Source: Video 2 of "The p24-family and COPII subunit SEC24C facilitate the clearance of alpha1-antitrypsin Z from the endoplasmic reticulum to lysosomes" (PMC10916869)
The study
The authors use cultured mammalian cells to ask how the Z mutant of alpha-1-antitrypsin (ATZ), a secretory protein that misfolds in the endoplasmic reticulum (ER), is handled inside cells and which proteins take part.

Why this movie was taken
It is an early check of the tagged proteins, testing whether the position of the fluorescent tag on ATZ matters. A live normal rat kidney (NRK) cell co-expresses VEN-ATZ (Venus at the N-terminus, with a signal sequence that directs it into the ER; green) and LAMP1-mCherry (lysosome marker; magenta). Overlap of the two colours appears white. The cell is treated with 250 nM bafilomycin A1, an inhibitor of the vacuolar-type ATPase. Single panel, spinning disk confocal, 60x objective. The printed clock runs from 0 to 780 min over 27 frames, about 30 min apart if evenly spaced; the caption says 12 hours. No scale bar is visible in the frames shown.

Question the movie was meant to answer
Where is N-terminally tagged ATZ relative to LAMP1-marked structures during bafilomycin A1 treatment, and does this change over time?

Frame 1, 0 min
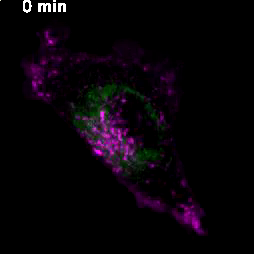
This NRK cell is making VEN-ATZ, a misfolding secretory protein whose signal sequence directs it into the ER. There, chaperones and quality control normally decide whether a client is exported, retained or degraded. From other work, ATZ folds and leaves the ER poorly, and is cleared by both proteasomes and lysosomes. LAMP1-mCherry marks lysosomes and late endosomes, which the V-ATPase keeps acidic so that their proteases work. Bafilomycin A1 blocks that pump, so VEN-ATZ reaching lysosomes should be degraded less, and its Venus, which acid dims, should stay brighter. The drug therefore tests for delivery that would otherwise go unseen, though a later rise in signal could reflect either effect.

At the start, VEN-ATZ looks mainly ER-resident: it forms diffuse perinuclear patches and a thin arc along the edge of the dark, probable nucleus, as expected for ER continuous with the nuclear envelope. LAMP1 compartments crowd beside the nucleus, probably near the microtubule-organizing centre, with others out in the cell's extensions; fainter LAMP1 along the margins may be at the plasma membrane. The two markers are largely separate. Slight overlap where ER borders the lysosome cluster could be simple proximity, since this resolution cannot separate neighbouring organelles from cargo inside a lysosome.

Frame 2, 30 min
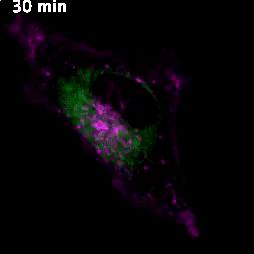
VEN-ATZ still behaves as an ER-retained protein half an hour into the movie. Its signal now fills a broader, more continuous territory on both sides of the lysosome cluster, and the thin arc still follows the now clearer nuclear edge, supporting the nuclear envelope reading. Continued synthesis with slow export could load the ER this way, but the sharper nucleus suggests that cell movement or a focus shift brought more ER into the optical section.

LAMP1 compartments look more compact beside the nucleus, and fewer bright ones remain in the extension at the cluster's far side, which has itself changed shape and reached outward. Dynein-driven transport toward the cell centre could contribute, though reshaping of the cell could too.

Mixed signal around the cluster is somewhat wider, but the brightest LAMP1 structures show no distinct VEN-ATZ filling. ER interleaved with lysosomes explains this as well as early delivery does, so cargo trapping by bafilomycin is not yet evident.

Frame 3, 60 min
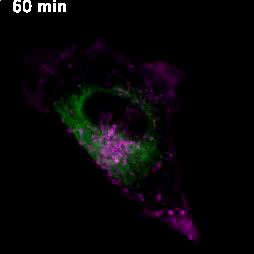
The cell has remodelled its outline while VEN-ATZ stays mostly in the ER. One narrow extension has pulled in and been replaced by a broad, thin margin; another margin has widened, and the opposite tail remains extended. Actin-driven protrusion and retraction probably underlie this. Faint, sheet-like LAMP1 in these margins fits some plasma-membrane LAMP1, as suggested earlier, while the tail still holds discrete LAMP1 puncta.

The nucleus and its surrounding organelles have shifted together toward the tail. VEN-ATZ now borders more of the nucleus, including the side that had only a thin arc, consistent with perinuclear ER reorganizing or entering the focal plane rather than with new export.

The LAMP1 cluster has loosened from a few bright masses into a finer mesh, with more mixed signal within it and small mixed patches along the far nuclear rim. Some VEN-ATZ may be entering lysosomes, but no persistent, discrete VEN-ATZ-filled LAMP1 compartment is resolved, so interleaved ER remains the simpler explanation.

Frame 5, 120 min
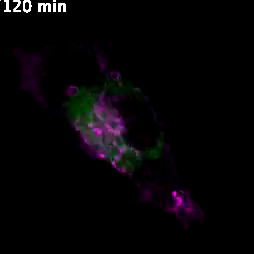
Some LAMP1 compartments are now large enough to resolve as rings: two sit at the outer edge of the ER territory, toward the broad margin, with LAMP1 in the limiting membrane and darker lumens. Fusion or impaired membrane retrieval under bafilomycin could swell late endosomes and lysosomes. Macropinosomes that acquired LAMP1 are another possibility, given the active margins nearby. Neither lumen holds visible VEN-ATZ, so enlargement here does not mean cargo trapping.

VEN-ATZ remains mainly perinuclear and ER-like, though dimmer and patchier. Toward the tail, LAMP1 partly borders a rounded VEN-ATZ patch, more likely an ER lobe beside lysosomes than a filled lysosome. Mixed signal now spreads through much of the lysosome cluster, making some delivery more plausible, but the softer image could also blend interleaved organelles.

The cell looks narrower as much of its broad margin disappears, mainly in the last half hour. Retraction probably explains part of this, but a patch of LAMP1 still lies far out where the margin had been, and VEN-ATZ fell by about a third together with LAMP1, so some margin may simply have left the focal plane. The nucleus lies farther toward the opposite flank, with the LAMP1 cluster stretched along its side, so contraction may have rearranged both.

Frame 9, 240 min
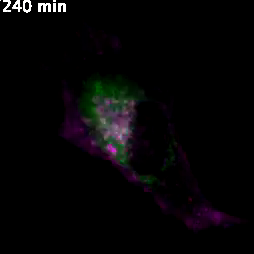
VEN-ATZ and LAMP1 now share one compact region beside the nucleus, where a patch dominated by LAMP1 has become a grainy, strongly mixed zone, clearest in the last half hour. Its persistence makes some lysosomal delivery more plausible: with the V-ATPase blocked, cargo should survive longer and Venus should be dimmed less. Still, individual filled lysosomes are not resolved. The Golgi, often juxtanuclear, is another candidate, since newly made LAMP1 and any exported ATZ pass through it.

Most other VEN-ATZ remains in ER, as a cap on the side away from the tail and a thin nuclear rim that thinned and broke up. The rounded patch seen at 120 min soon merged into perinuclear ER, supporting the ER-lobe reading. A bright LAMP1 body at the zone's tailward end carries little VEN-ATZ, so accumulation is not uniform.

The two LAMP1 rings were no longer distinct at 150 min, but another small ring, again with no VEN-ATZ visible inside, then lay just tailward of the nucleus. Swollen LAMP1 compartments therefore recurred in this cell, although none could be followed from one exposure to the next. Bright puncta in the tail became few, leaving mostly diffuse LAMP1 by 240 min, perhaps through inward transport or movement out of focus.

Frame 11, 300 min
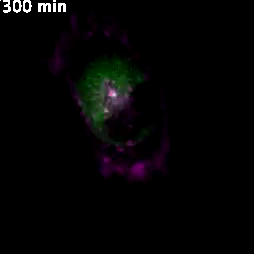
The cell has pulled in its long tail and shifted toward the opposite end. The tail shortened to a blunt, LAMP1-bearing stump within the first half hour; then a wider margin with faint LAMP1 extended at the far end. Actomyosin contraction and release of rear adhesions probably drove this, carrying nucleus and organelles along.

The grainy mixed zone first condensed into a smoother patch beside the nucleus, then shrank to a small core with a few bright bodies. One carries strong signal from both LAMP1 and VEN-ATZ, the best candidate so far for cargo in a lysosome, though Golgi or overlying ER remains possible. Dynein-driven clustering near the centrosome could explain the compaction, as could a focus change. The loss of mixed area weakens the earlier inference from its persistence, since steady trapping should not shrink it.

VEN-ATZ otherwise remains in ER, which now wraps the core and forms a more continuous rim around the tailward side of the nucleus.

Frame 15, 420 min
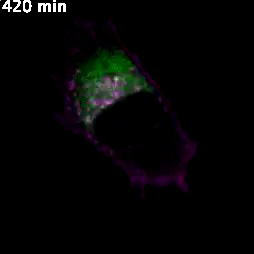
VEN-ATZ is mixing with LAMP1 again beside the nucleus, this time in a more granular zone. The small core broadened within the first half hour, resolved by 360 min into a rosette of mixed bodies around a darker centre, then spread into a band between the ER and nucleus. The shrinkage seen at 300 min was therefore not lasting loss, and rearrangement or focus probably caused it.

Discrete bodies rich in both proteins now recur, making lysosomal delivery with reduced degradation or Venus dimming more plausible. Four to seven compact VEN-ATZ spots stand out in each exposure, all with some LAMP1. They vary: some are dominated by LAMP1, while at 390 min two or three are dominated by VEN-ATZ. They cannot be tracked individually. Golgi or interleaved ER could still contribute, and paired signals at 390 min might be one organelle moving between exposures.

Most VEN-ATZ remains in an ER cap on the side away from the tail. The tailward nuclear rim fragmented and disappeared by 390 min as the tail end lengthened, consistent with ER and nucleus repositioning, although a focus change could remove a thin rim.

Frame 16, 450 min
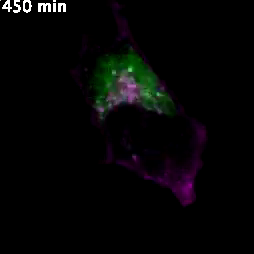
VEN-ATZ again stands out in compact bright spots against its diffuse ER signal. Two lie where the ER cap meets the tip of the LAMP1 cluster, and two more sit along the flank. They are pale, so some LAMP1 signal coincides, but VEN-ATZ dominates. Lysosomes or late endosomes holding undegraded cargo, with Venus spared from acid, would look like this. ER-derived inclusions or autophagic bodies touching lysosomes remain possible. Similar VEN-ATZ-dominated spots were present by 390 min and their number has barely changed since 360 min, so this continues a slow build-up and is not an onset.

The broad mixed band has condensed into a LAMP1-rich wedge against the nucleus, while smaller mixed bodies line the nuclear border on both sides. Overlap is therefore becoming more punctate, not simply more extensive, which modestly favours delivery to discrete compartments over blended ER.

The cell has tapered its tail to a LAMP1-bearing tip and extended a thin process opposite. Its ER reaches farther along one nuclear flank, so cell reshaping probably contributes to the rearrangement.

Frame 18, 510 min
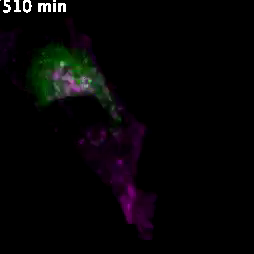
VEN-ATZ remains in two pools, a diffuse ER cap and compact bodies at the LAMP1 cluster. By 480 min a bright VEN-ATZ-rich spot sat where the cap meets the cluster. It may be one of the 450 min pair, but it lies between their expected positions, so which one, or whether either, is uncertain. Mixed bodies also gather at the cluster's flank and line a strand of VEN-ATZ along the nucleus, while LAMP1-dominated bodies persist, so overlap remains selective.

The cell lengthened its tail and spread a thin LAMP1-bearing sheet beside it within the first half hour, probably by actin-driven protrusion. The second half hour shows no biology that can be trusted. At 510 min almost every organelle and the whole outline match 480 min after one uniform displacement, whereas elsewhere in the movie the organelles are rearranged between neighbouring exposures. The field was moved, and the two exposures were probably taken close together or repeated, so the bright spot's unchanged place is not evidence for a long-lived compartment.

LAMP1 puncta appeared in a loose arc tailward of the nucleus by 480 min and look slightly more ring-like at 510 min. They contain little VEN-ATZ. A swollen compartment or clustered lysosomes could explain this, again showing that LAMP1 organelles need not contain visible cargo.

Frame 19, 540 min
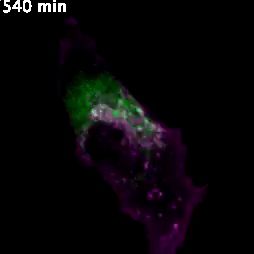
The cell has broadened its tail into a wide sheet and drawn out a tapered, ER-poor process behind the cap. Actin-driven spreading probably explains this. The nucleus and ER also lie at a new place, but the field was moved before this exposure and largely moved back, so how far they travelled cannot be told. Faint LAMP1 outlines the enlarged margins, again fitting some plasma-membrane LAMP1.

VEN-ATZ remains diffuse in the ER cap, but its overlap with LAMP1 now forms a continuous crescent over the nucleus and a granular band along one flank. Compact VEN-ATZ spots have risen from four to ten, several of them in that band, and most coincide with LAMP1. They modestly strengthen the case for cargo in lysosomes, although ER packed between them or Golgi remains possible. Both markers brightened together by roughly a third, so a better focal section may have revealed some of them. The spot seen at the cap border at 510 min can no longer be identified confidently.

In the tail, discrete LAMP1 puncta carry little VEN-ATZ. A ring-like group there resolves into separate puncta. It lies farther from the nucleus than the 510 min arc, so it may not be the same structure, but it shows that clustered lysosomes can mimic one swollen compartment. Overlap remains concentrated in juxtanuclear LAMP1 compartments.

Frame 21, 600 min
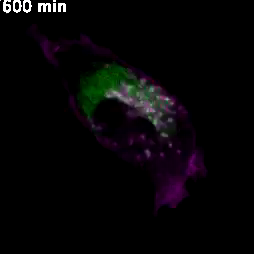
VEN-ATZ now coincides with LAMP1 in many discrete bodies, some of them beyond the diffuse ER. By 570 min, bright mixed bodies lined the outer edge of the flank band. By 600 min the band looks distinctly granular, and a few pale bodies lie past its tailward end, including one in the otherwise ER-poor cytoplasm tailward of the nucleus. Interleaved ER explains these isolated bodies less well, so they strengthen the case for undegraded, less acid-dimmed cargo in lysosomes or late endosomes. Neighbouring LAMP1 puncta still carry little VEN-ATZ, so loading remains uneven. Whether cargo newly arrived or loaded organelles moved there is unclear.

The mixed crescent against the nucleus has narrowed to a strip, where Golgi or ER could still contribute. VEN-ATZ also persists in the ER cap, so most of it has not left the ER.

The cell withdrew its tail to a blunt, LAMP1-bearing end, mainly in the last half hour, probably by actomyosin contraction; this may have drawn peripheral lysosomes inward.

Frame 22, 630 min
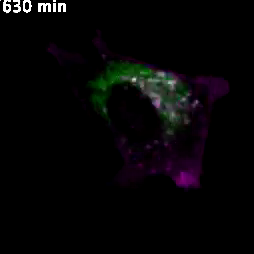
VEN-ATZ and LAMP1 still meet in discrete bodies, and the continuous mixed strip against the nucleus has now broken up. In its place are a small body bright in both proteins at the ER-cap end and a larger, LAMP1-richer body midway along the nuclear flank. This makes blended ER a weaker explanation for the strip and modestly favours cargo held in lysosomes or late endosomes, though Golgi fragments could look similar. Other mixed bodies have spread apart in the flank band, a few beyond its outer edge where diffuse ER is scarce. Tailward bodies are now fainter and carry little VEN-ATZ; movement or focus could explain that as well as cargo loss.

The cell has shortened, pushed out a blunt LAMP1-bearing lobe on the flank-band side and drawn its cap-side end into two thin processes, probably through actin-driven protrusion and actomyosin contraction. The ER cap has thinned into a patchier layer around the nucleus, so reshaping probably helped disperse the organelles.

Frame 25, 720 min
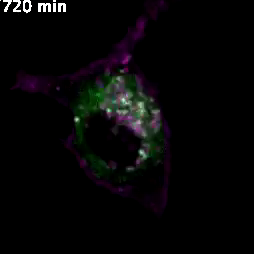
VEN-ATZ now occupies discrete LAMP1-positive bodies around much of the nucleus, not only in the flank cluster. By 690 min a large pale body lay at the cluster's tailward end and a VEN-ATZ-rich spot sat on the opposite nuclear flank. Similar bodies occupy both places at 720 min, and their probable persistence, with the second well away from the cluster, favours stable compartments holding undegraded, less acid-dimmed cargo. ER inclusions contacting lysosomes remain possible. A LAMP1-dominated strip persists against the nucleus, so loading is still uneven.

The ER cap is dimmer, while VEN-ATZ-bearing ER newly surrounds the tailward nucleus by 720 min. Redistribution or focus could thin the cap, so this does not show a net transfer from ER to lysosomes.

The cell lost its bright LAMP1 tail tip between 660 and 690 min, then became more compact and showed a long LAMP1-bearing process at the cap end. Actomyosin contraction and renewed protrusion probably repositioned its organelles.

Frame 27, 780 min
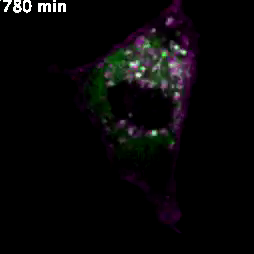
VEN-ATZ ends the movie in many discrete LAMP1-positive bodies, the clearest such pattern so far: 28 compact VEN-ATZ spots, all with LAMP1. At 750 min much of the cluster still looked blended. At 780 min it resolves as distinct bodies: several lie in the ER-poor cytoplasm toward the cap end, others in a row along the tailward nucleus. The LAMP1-dominated strip beside the nucleus now reads as a line of mixed bodies. Interleaved ER or a single juxtanuclear Golgi explains this spread poorly, so lysosomes or late endosomes holding undegraded, less acid-dimmed cargo are now the best reading. A few spots show mostly VEN-ATZ, and could be ER inclusions or organelles that moved between exposures.

The jump since 750 min is probably not all new delivery, because both markers brightened together by about 40%, as a better focal section would cause. Focus alone does not explain the endpoint: LAMP1 bodies were resolved just as sharply at 0 min, when almost no VEN-ATZ spots were present.

Diffuse VEN-ATZ persists in ER on one nuclear flank and tailward, so delivery is partial.

The cell regrew a LAMP1-tipped tail by 750 min, then broadened its cap-end process while the side process thinned, which may have helped separate the bodies. Without an untreated cell, the movie cannot assign the accumulation to bafilomycin.

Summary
VEN-ATZ enters the ER and folds poorly. From other work, ATZ monomers go to proteasomes and ATZ polymers to LAMP1-positive endolysosomes (PMC11169228). Bafilomycin blocks the V-ATPase, so cargo reaching lysosomes should be degraded less and Venus, half-dimmed near pH 6 (PMC6032295), should stay brighter. At 0 min, VEN-ATZ was diffuse and ER-like, largely separate from a LAMP1 cluster beside the nucleus: about 29% of LAMP1 spots held a local VEN-ATZ peak, against 16% expected by chance. Between 120 and 420 min, mixed signal at this cluster spread, shrank to a small core near 300 min and broadened again, so blended ER, Golgi and focus remained serious alternatives. Compact VEN-ATZ spots, 0-2 per exposure through 150 min, numbered 4-7 from 330 to 510 min, 13-21 from 570 to 750 min, and 28 at 780 min, when 82% of LAMP1 spots held VEN-ATZ (26% by chance). Diffuse VEN-ATZ persisted in the ER throughout. The cell repeatedly extended and retracted its margins, probably through actin and myosin, which complicates tracking of compartments. The 480 and 510 min exposures show nearly the same scene and count as one observation.

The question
The movie largely answers this. VEN-ATZ begins mainly in ER separate from LAMP1 (0 min) and ends in two pools: persistent ER, and many discrete LAMP1-positive bodies (780 min). The change is gradual and uneven: ambiguous at 120 min, suggestive from about 360 min and convincing from 600 min. Focus does not explain it, since LAMP1 bodies were equally sharp at 0 min without VEN-ATZ spots. N-terminally tagged ATZ therefore probably reaches lysosomes or late endosomes and accumulates there. In the companion movie, C-terminally tagged ATZ also goes from ER to LAMP1-positive bodies under bafilomycin, by about 360 min. So tag position does not prevent the behaviour, though one cell each cannot compare rates. In a bafilomycin-treated cell depleted of TMED9, C-terminally tagged ATZ also formed bright spots, but only about a third coincided with dextran-filled lysosomes, against over 90% in the control-shRNA cell; the drug alone therefore does not force such overlap. One optical section cannot prove that cargo lies inside, accumulation could reflect less degradation, brighter Venus or both, and no untreated cell assigns it to bafilomycin.

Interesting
1. Some compact spots are dominated by VEN-ATZ (390, 450 and 780 min), the early ones near the ER border of the LAMP1 cluster. They could be ER inclusions or carriers not yet fused with lysosomes, or the signals may be offset by movement between exposures. Bafilomycin can itself block autophagosome-lysosome fusion, at least partly through SERCA in fly cells (PMC4428688), but ATZ polymers reach endolysosomes without autophagosomes in other mammalian cells (PMC11169228). The TMED9-depleted cell shows that bright ATZ spots can lie outside lysosomes. Confidence is low to moderate. Fast imaging with ER, LC3 and ER-exit-site markers, plus correlative electron microscopy, would test this.

2. LAMP1 compartments load unevenly: juxtanuclear bodies are often rich in VEN-ATZ, while many tailward puncta carry little (600 min), although a loaded row lies tailward of the nucleus by 780 min. Delivery may favour lysosomes near the ER, with others loading later or loaded ones moving out. I am fairly sure of the unevenness, less of its cause. Dispersing lysosomes with Arl8 or clustering them by nutrient starvation, then measuring loading per lysosome, would test this.

3. LAMP1 rings with dim lumens and no visible VEN-ATZ appear at 120 min (two) and 150 min (one, elsewhere). They could be swollen endolysosomes or macropinosomes. In the companion C-tagged cell, ring-like LAMP1 compartments recur from 30 to 180 min, modestly favouring swelling. The rings are clear, their identity is not. Preloaded and newly added fluid-phase dextrans, with a macropinocytosis inhibitor, would distinguish these.

